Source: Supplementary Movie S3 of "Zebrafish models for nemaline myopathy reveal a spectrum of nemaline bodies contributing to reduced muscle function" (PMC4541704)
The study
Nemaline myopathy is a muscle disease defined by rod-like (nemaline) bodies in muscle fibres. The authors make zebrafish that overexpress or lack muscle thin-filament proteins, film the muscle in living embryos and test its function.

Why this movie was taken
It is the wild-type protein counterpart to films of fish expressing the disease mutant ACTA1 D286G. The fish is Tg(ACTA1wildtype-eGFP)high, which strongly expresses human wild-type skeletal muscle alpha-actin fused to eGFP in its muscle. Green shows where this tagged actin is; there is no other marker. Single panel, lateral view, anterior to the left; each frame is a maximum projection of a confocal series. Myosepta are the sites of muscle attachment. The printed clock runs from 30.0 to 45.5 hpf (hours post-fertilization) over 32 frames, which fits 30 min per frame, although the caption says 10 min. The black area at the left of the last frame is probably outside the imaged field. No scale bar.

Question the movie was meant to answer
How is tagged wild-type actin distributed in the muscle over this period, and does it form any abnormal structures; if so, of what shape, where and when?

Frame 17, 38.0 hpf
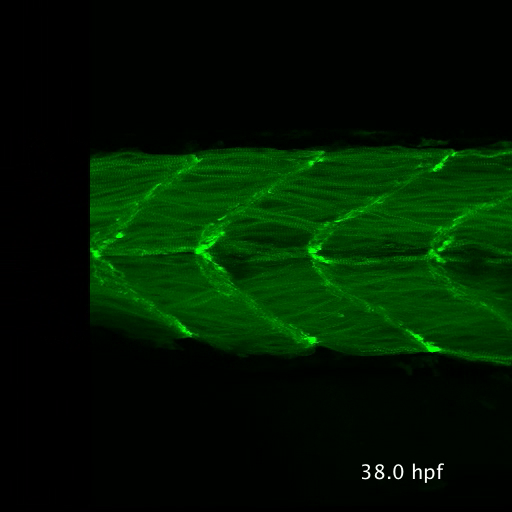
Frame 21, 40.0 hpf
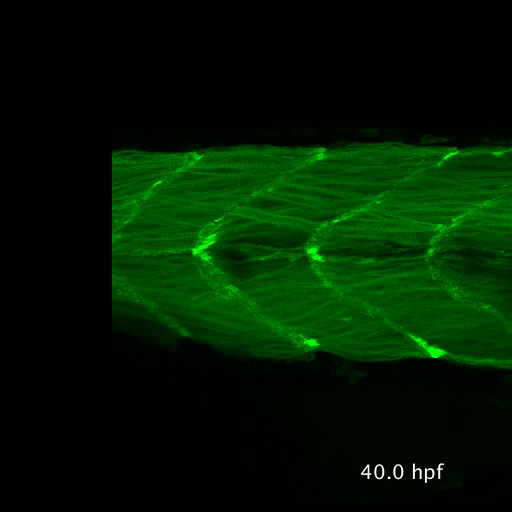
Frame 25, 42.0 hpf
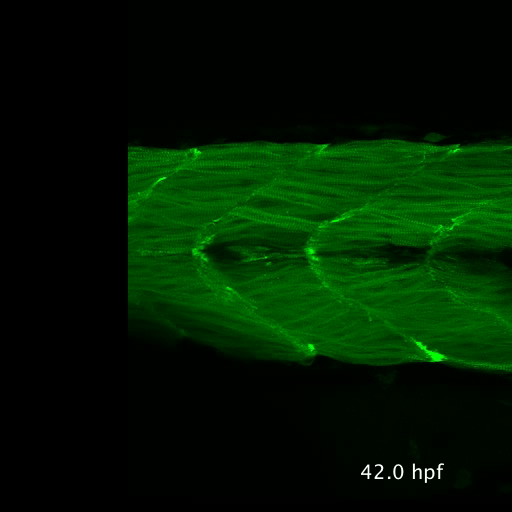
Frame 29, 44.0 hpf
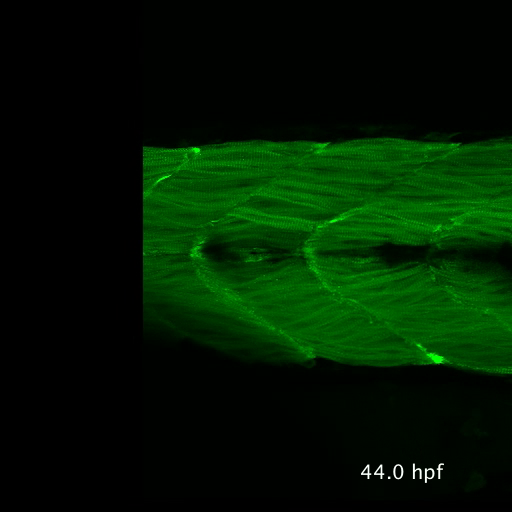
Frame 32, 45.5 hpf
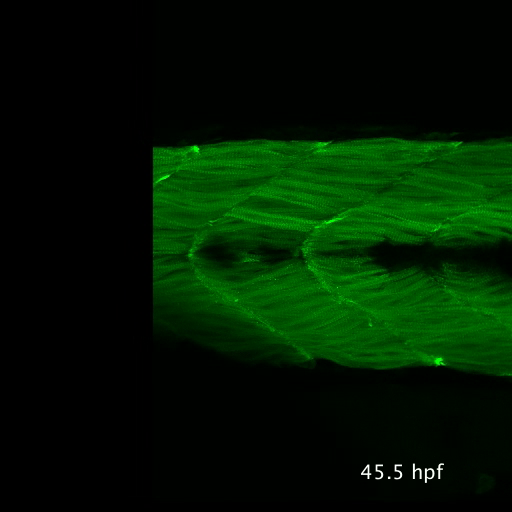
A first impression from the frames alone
A thin line of tagged wild-type actin condenses into a slender curved body that grows while nearly every other end deposit fades. Frames: an ill-defined brighter stretch of the septal band sharpens into a solid, smooth, slightly curved streak from about frame 18. It stays in place and keeps gaining contrast to 45.5 hpf, while the blocky deposits around it are lost. It follows the septum, so it crosses the ends of several fibres or lies across one broad fibre end, unlike rods lying along a shaft. Inference: it could be an early nemaline-like aggregate caused by dose rather than mutation. It could also be dense normal filaments at a fast-fibre end, or a fibre end turned edge-on to the viewer. Its growth against the general trend argues against bleaching or a change in display.

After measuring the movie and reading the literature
Tagged normal actin forms thin streaks at attachments
In one zebrafish making too much tagged normal actin, two thin streaks sharpen at muscle attachment sites while most bright fibre-end deposits fade; they may be early actin clumps of the kind the source paper reports, but a normal fibre end seen edge-on is not ruled out.

What the streak is cannot be settled here: re-slicing, labelling, FRAP and electron microscopy are impossible on a projected one-channel movie, and the low-expressing control did not come out clean.

What is seen is real. On the dorsal limb of the anterior septum a compact tip at frame 18 (5.9 x 1.3 px) becomes a smooth, slightly curved line of 13-15 x 2.6 px by frames 27-31. Bright end deposits fall from 51 to 4 while tissue signal doubles, so bleaching does not explain the contrast. Of 5 long tracks to frame 31, 2 rise and 3 fall.

The first reading needs narrowing. A band exists there from frame 8, is as strong at frame 14 as at the end, then shrinks and re-brightens, so net accumulation since frame 14 is not shown (a check agrees from frame 13). A second streak on the next septum grows from 4.6 x 1.9 px to 19.6 x 2.8 px.

My best explanation, about 50%, is an early myoseptal actin aggregate. In Movie S4, the same line later, all 8 distinct late septal objects traced back without selection had grown. No bright fibre runs into the first streak, whereas the same measure detects one at a low-line fibre end. Against this, a thin start followed by a rounded end is clear in only 2 of those 8; others stay elongated, and two were never thin. I therefore withdraw a general thin-to-globular sequence.

The main rival, about 38%, is a normal fibre end seen edge-on. The low line, which the paper shows without aggregates, has 3 of 5 rising long tracks, including one elongated body at its ventral edge and one streak on a bright fibre. The second S3 streak also has brighter flanks. A dose-driven nemaline rod is less likely: the S1 rod is similar in size but straight and nearer the fibre axis, many S2 rods lie inside fibres, and the S3 streak stays on the septum.

The source paper already reports that this line forms only globular aggregates at the myosepta, early, citing Movies S3 and S4, and never rods. Fig. S1 dates them from 48 hpf; Fig. S2 shows they carry actinin2 and phalloidin signal. Figures 2, 4, 8 and 13, which also use wild-type lines, do not show this streak. What remains new is small: two elongated streaks in one fish, by 38.5-40 hpf, if they are aggregates.

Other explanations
1. Normal dense actin at a fibre end, seen edge-on as the septum tilts (about 38%). For: the streak follows the septum and re-forms within an older band; the low line has elongated septal ends, one on a bright fibre (flank 1.72-1.97) that holds steady at 43-53 px over frames 29-35 and one that goes from 7 to 46 px; streak 2 has flanks of 1.24-1.41. Against: streak 1 has no bright fibre feeding it and sharpens for 7 h while 3 of 5 tracked deposits fall. Not excluded.
2. Dose-driven nemaline rod (about 7%). For: the S1 mutant rod is of similar size, 10.1 x 3.1 px. Against: that rod is straight and nearer the fibre axis, many mutant rods in S2 lie inside fibres, the S3 streak follows the septum, and the paper says wild-type actin never makes rods. No second marker.
3. Display, drift, focus or projection artefact (about 5%). For: display clipping, a moving field edge, and thickness lost in projection. Against: growth survives local normalisation, tissue brightens, and it persists across frames 18-32.

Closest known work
PMC4541704 (opened, source, nearest): same line and movie; reports myoseptal aggregates. What is left: some are elongated, and slender streaks are visible by 38.5-40 hpf, if they are aggregates.
PMC5821405 (opened, passages): actinin2 aggregates growing from myosepta in Actc1b morphants; actin loss, fixed tissue.
PMC3235150 (opened, passages): D286G-EGFP mouse accumulations and rods; mutant protein; states that wild-type ACTA1-EGFP transfection does not produce such lesions in C2C12.
PMC1779783 (opened, passages): wild-type actin-EGFP mostly integrates in C2C12, small aggregates in some myoblasts; no septa.
PMC6068151 (opened, no match for the aggregate terms): D286G treatment study.
PMC4257009 (search listing only, not opened): tmod4 zebrafish rods.

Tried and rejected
Unique body: rejected. Onset at frame 15-18: rejected. Global bleaching: rejected. Wild-type aggregates generally start thin and become globular: my first version rested on hand-picked S4 bodies; the unselected trace-back showed 2 of 8, so withdrawn. S6 as a clean negative: rejected, 3 of 5 long tracks rise. Early/late neighbourhood test: not usable; it took old deposits nearby as the early value and scored streak 1 at 2.57 to 2.78 and streak 2 at 3.05 to 2.59. First two crops missed the septum.

